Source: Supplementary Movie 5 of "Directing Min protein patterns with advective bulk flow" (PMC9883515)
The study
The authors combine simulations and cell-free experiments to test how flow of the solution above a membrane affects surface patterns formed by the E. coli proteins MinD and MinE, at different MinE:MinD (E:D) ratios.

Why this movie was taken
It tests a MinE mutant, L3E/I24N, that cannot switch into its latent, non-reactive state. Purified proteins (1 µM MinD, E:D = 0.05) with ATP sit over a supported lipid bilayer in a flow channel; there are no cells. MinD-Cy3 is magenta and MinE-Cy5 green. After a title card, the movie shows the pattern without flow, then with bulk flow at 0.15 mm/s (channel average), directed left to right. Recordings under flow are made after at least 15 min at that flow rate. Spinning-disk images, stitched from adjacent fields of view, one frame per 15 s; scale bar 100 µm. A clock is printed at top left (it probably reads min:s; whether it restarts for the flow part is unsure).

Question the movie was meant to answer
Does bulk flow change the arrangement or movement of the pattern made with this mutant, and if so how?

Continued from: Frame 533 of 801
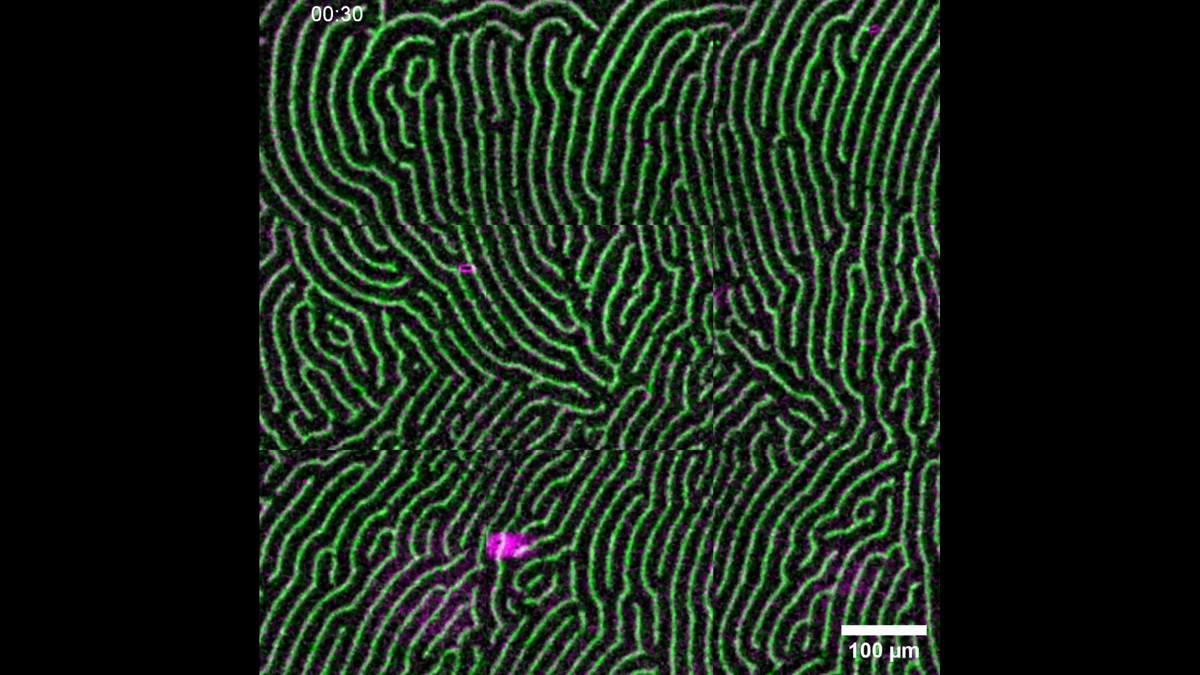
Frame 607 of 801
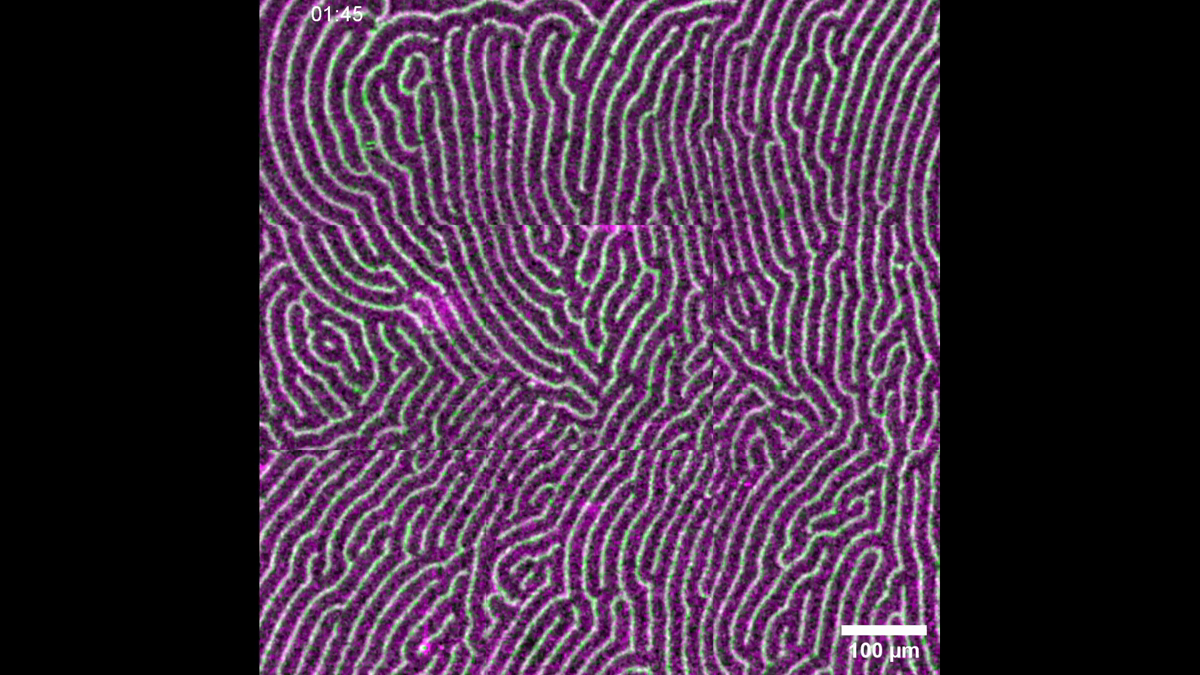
Under flow, MinD and the switch-locked MinE go on cycling, and the pattern comes closest to repeating itself every 45 s, in the nested loops as well as in the plain bands. Each 15 s step is again 0.35 of a spacing downstream or 0.65 upstream. Cycles of about 43 s downstream or 23 s upstream both produce this recurrence, so it does not settle direction.

The layout survives but is not fixed. The nested domain at upper left keeps its place, while through 01:45 the central kinks and much of the rest slide roughly 10 µm upstream, about 0.1 µm/s. Sample drift would have moved the upper-left domain too. At the nominal average speed, about 11 mm of solution passes downstream in these 75 s, so domain borders are not swept along by the bulk; local attachment and release must continually rebuild them. Their slow retreat may mean that waves on one side gain ground on those opposite, and it is not itself the wave speed.

Mixed orientations persist with little further alignment, suggesting a quasi-steady state in which alignment is partial even though wave polarity is shared. The stronger MinD haze is frame-wide, so probably contrast scaling.

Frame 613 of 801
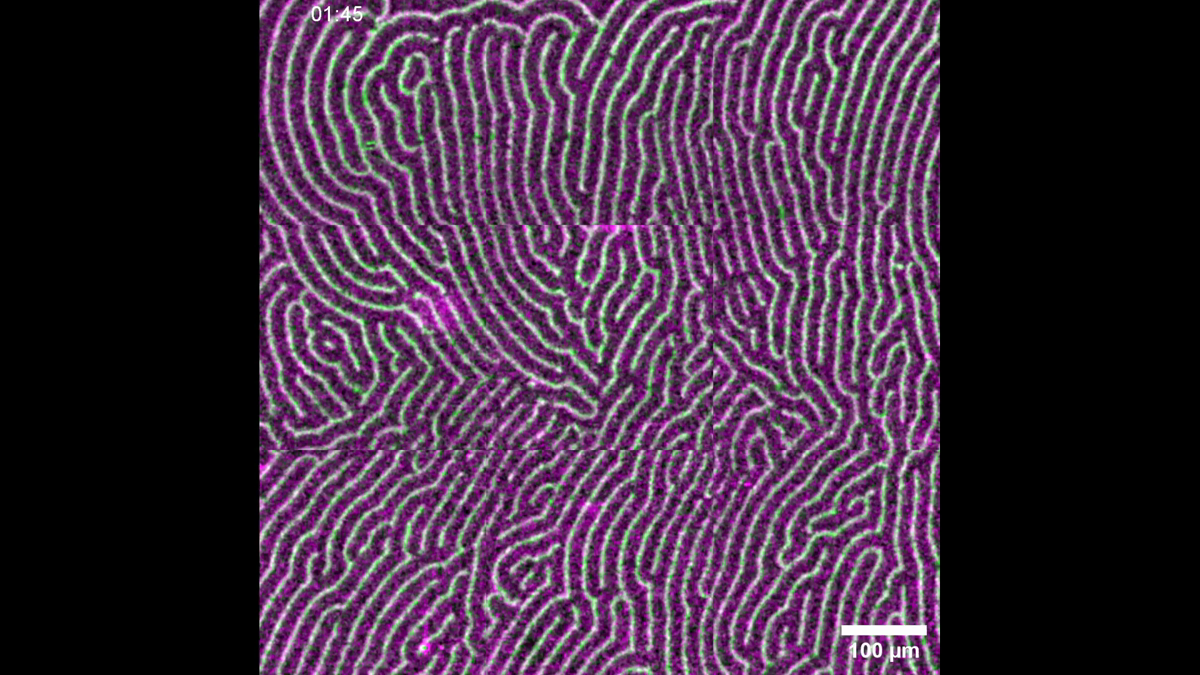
MinD and the switch-locked MinE show no new step here. This is still the time point at clock 01:45 under flow, and every band, free end and kink, and the dot inside the middle-left loop, sits exactly where it was because the same recorded image is being held. The stillness therefore does not mean that MinD attachment and MinE-driven release have paused, or that flow has frozen the bands. It also adds no evidence about cycle period or direction of travel.

The held image does show a local patch, between the nested loops and the oblique bands, where MinD signal stays high even in the gaps. MinE-bearing bands still cross it, so patterning continues there. MinD-rich patches at earlier time points under flow also appeared in one place and were absent from it 15 s later, so this excess is probably MinD-bearing aggregate or debris passing in the solution rather than extra MinD bound by the waves.

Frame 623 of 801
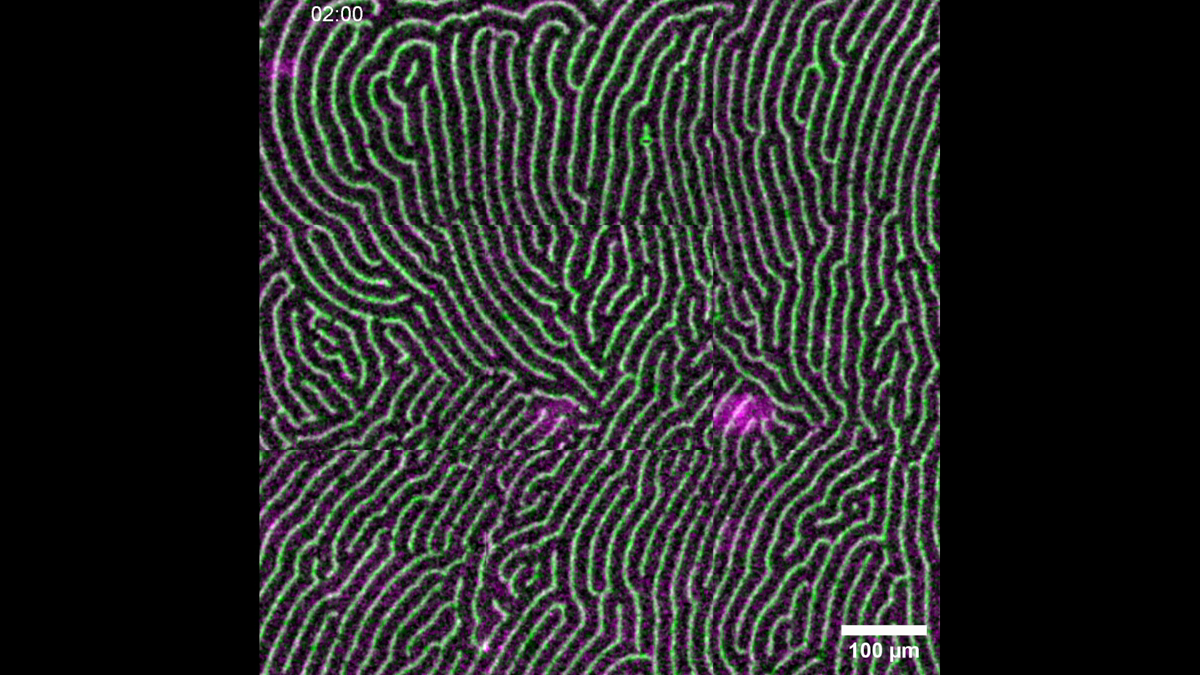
MinD and the switch-locked MinE advance another step under flow while keeping the same layout of nested loops, kinks and band patches. At the upper left, a closed ring is replaced by a short bar inside a larger loop. The middle-left dot breaks into fragments just as a dot appears inside the lower-right loop. These centres are therefore at different phases. The phase step over these 15 s is nearly the same across the membrane, however, so they share one rhythm, probably set by common protein supply and turnover, with each site offset by its place in the wave train. Ring expansion and collapse both remain possible.

The MinD-rich patch between the nested loops and oblique bands has gone within 15 s. Other MinD-rich patches now appear elsewhere, the brightest cut off at a stitching seam, with a fainter look-alike upstream along the same flow line, as expected for an object moving between neighbouring exposures. They are probably MinD-bearing aggregates or lipid debris carried by the flow, since bands continue through them. The lower MinD haze is again frame-wide, probably contrast scaling.

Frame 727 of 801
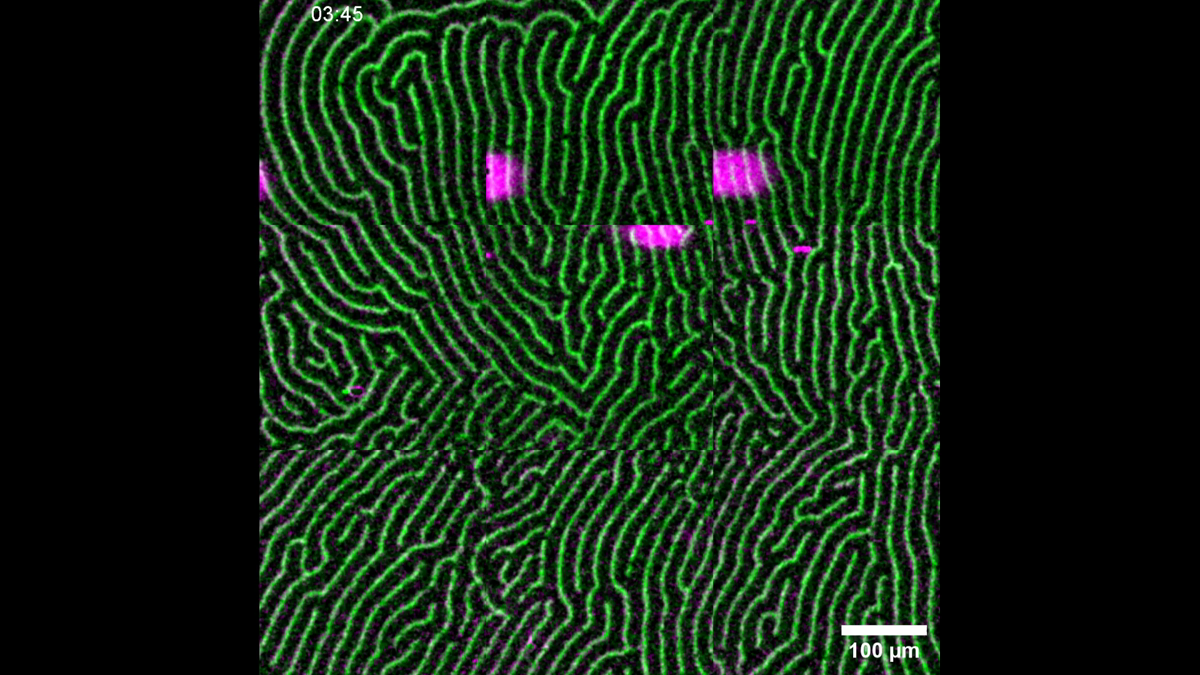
MinD and the switch-locked MinE keep rebuilding a recognisable layout under flow through 03:45, but that layout moves. The upper-left domain stays put, while the central V-shaped kinks and most other landmarks shift some 15 µm upstream over these 105 s, against the flow and far more than anything drifted without flow. The bands themselves still take their uniform step of 0.35 of a spacing downstream or 0.65 upstream, so slow border drift and wave travel are separate motions. The drift probably reflects uneven competition where wave trains of different orientation meet. Overall alignment hardly changes.

At the upper-left centre, the alternation of closed ring and short bar gives way from about 02:30 to an open, arched hook. Local differences in recovery probably let bands there stay open-ended. Near the central convergence, bands that had met as loose ends join into V-shaped kinks by about 03:15, as expected where colliding wave trains have similar timing.

The large MinD-rich patches each last one time point, and look-alikes recur along the flow line in one exposure set. With small streaks elongated along the flow, this strengthens the case for passing aggregates or debris. Bands run on beneath them, so the membrane cycle is not visibly disrupted.

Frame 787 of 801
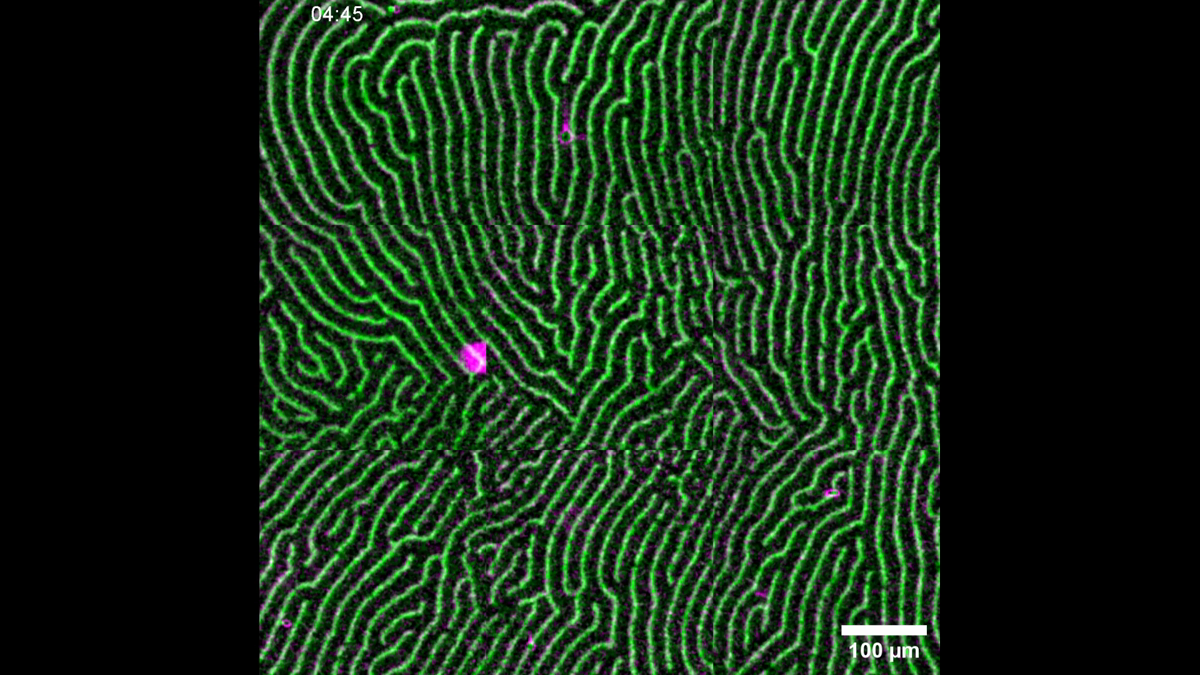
MinD and the switch-locked MinE keep rebuilding the same kinds of domain under flow through 04:45: the arched domain at upper left, the nested loops at middle left and the central column of V-shaped kinks all persist. Change is again local. Beside the central column, where short bands crowd together, a small hook forms at 04:15 and has reconnected by 04:30, probably because uneven membrane recovery lets neighbouring fronts join or break.

The kinks and most landmarks move about another 10 µm upstream in this minute, continuing the earlier drift, while the arched domain stays. This shows domain borders retreating against the flow, not which way the waves themselves travel. Their uniform step still fits 0.5 µm/s downstream or 0.9 µm/s upstream, with MinE on the downstream side throughout.

The broad MinD-rich patches have gone by 04:00, supporting passing material, and another compact one appears only at 04:45. One small ring-like body is caught twice at 04:15, in neighbouring exposures, lies about 90 µm farther downstream at 04:30, then stays put at 04:45, as if caught at the bilayer. The bands around it do not follow. Flow thus probably acts through dissolved protein, while the membrane pattern remains locally regenerated with mixed orientations.

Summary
MinD-ATP binds the bilayer and recruits more MinD. MinE binds that MinD and triggers ATP hydrolysis, releasing it to the solution to recharge and rebind (known from other work). Here, switch-locked MinE sustained patterning at only 5% of the MinD concentration. Without flow (00:00-04:45), the proteins formed spirals and curved bands about 25-31 µm apart, with MinE concentrated along one edge. Large spirals kept their cores and handedness. Bands and gaps nearly changed places every 15 s, a cycle of about half a minute. MinE faced the spiral cores, so waves probably ran outward at about 0.8-0.9 µm/s, while fragments joined, closed and broke at domain borders.

In the flow recording (clock restarted, 00:00-04:45), the large spirals were gone. Thinner bands about 21 µm apart ran mostly steeply across the flow beside oblique patches and nested loops. In almost every band MinE lay about 1 µm downstream of MinD, and all bands took the same phase step. The layout lasted, but most landmarks slid slowly upstream. Solution passed far faster than any landmark moved, so the pattern is regenerated locally, with flow probably acting through dissolved protein.

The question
Partly answered. The arrangement differs clearly: spirals with many directions (frames 135-427) versus thin bands mostly across the flow with one shared polarity (frames 503-787). Flow is the likely cause, but the transition was not recorded and no equally aged no-flow sample is shown, so ageing or protein loss could contribute.

Movement also differs: waves that pointed many ways now step in one common direction. Which way is not settled. Each 15 s step is 0.35 of a spacing downstream (about 0.5 µm/s, 43 s cycle) or 0.65 upstream (about 0.9 µm/s, 23 s cycle). The smaller step favours downstream. The MinE-rich side favours upstream, since in the study's wild-type recordings, made the same way, waves move toward their MinD-rich side with and without flow, unambiguously so at E:D = 2 under faster flow. Whether that rule holds for this mutant under flow is not tested here.

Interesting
1. The central kinks and most landmarks drift about 45 µm upstream over 04:45, about 0.15 µm/s, while the upper-left domain stays, so it is not sample drift. The drift is well supported; its cause is not. In the wild-type flow recordings landmarks that drift go with the flow, even where the waves appear to run upstream, so drift does not reveal wave direction. Test: reverse the flow and track landmarks.

2. MinE's one-sided offset shrinks from about 2 to 1.2 µm under flow and turns to the downstream side everywhere. This could mean upstream waves with MinE at the rear, or downstream waves in which flow shifts MinE rebinding forward. The polarity is secure; its meaning is uncertain. Test: image single bands every 1-2 s in both channels, with flow on and off.

3. The rhythm is shared across the whole membrane in each condition: near-return every 30 s without flow, every 45 s with flow. Either flow slows the cycle (33 to 43 s) or speeds it up (33 to 23 s), depending on direction. The recurrence is secure; the period is not. Test: kymographs at 1-2 s sampling, with photobleaching to measure turnover.

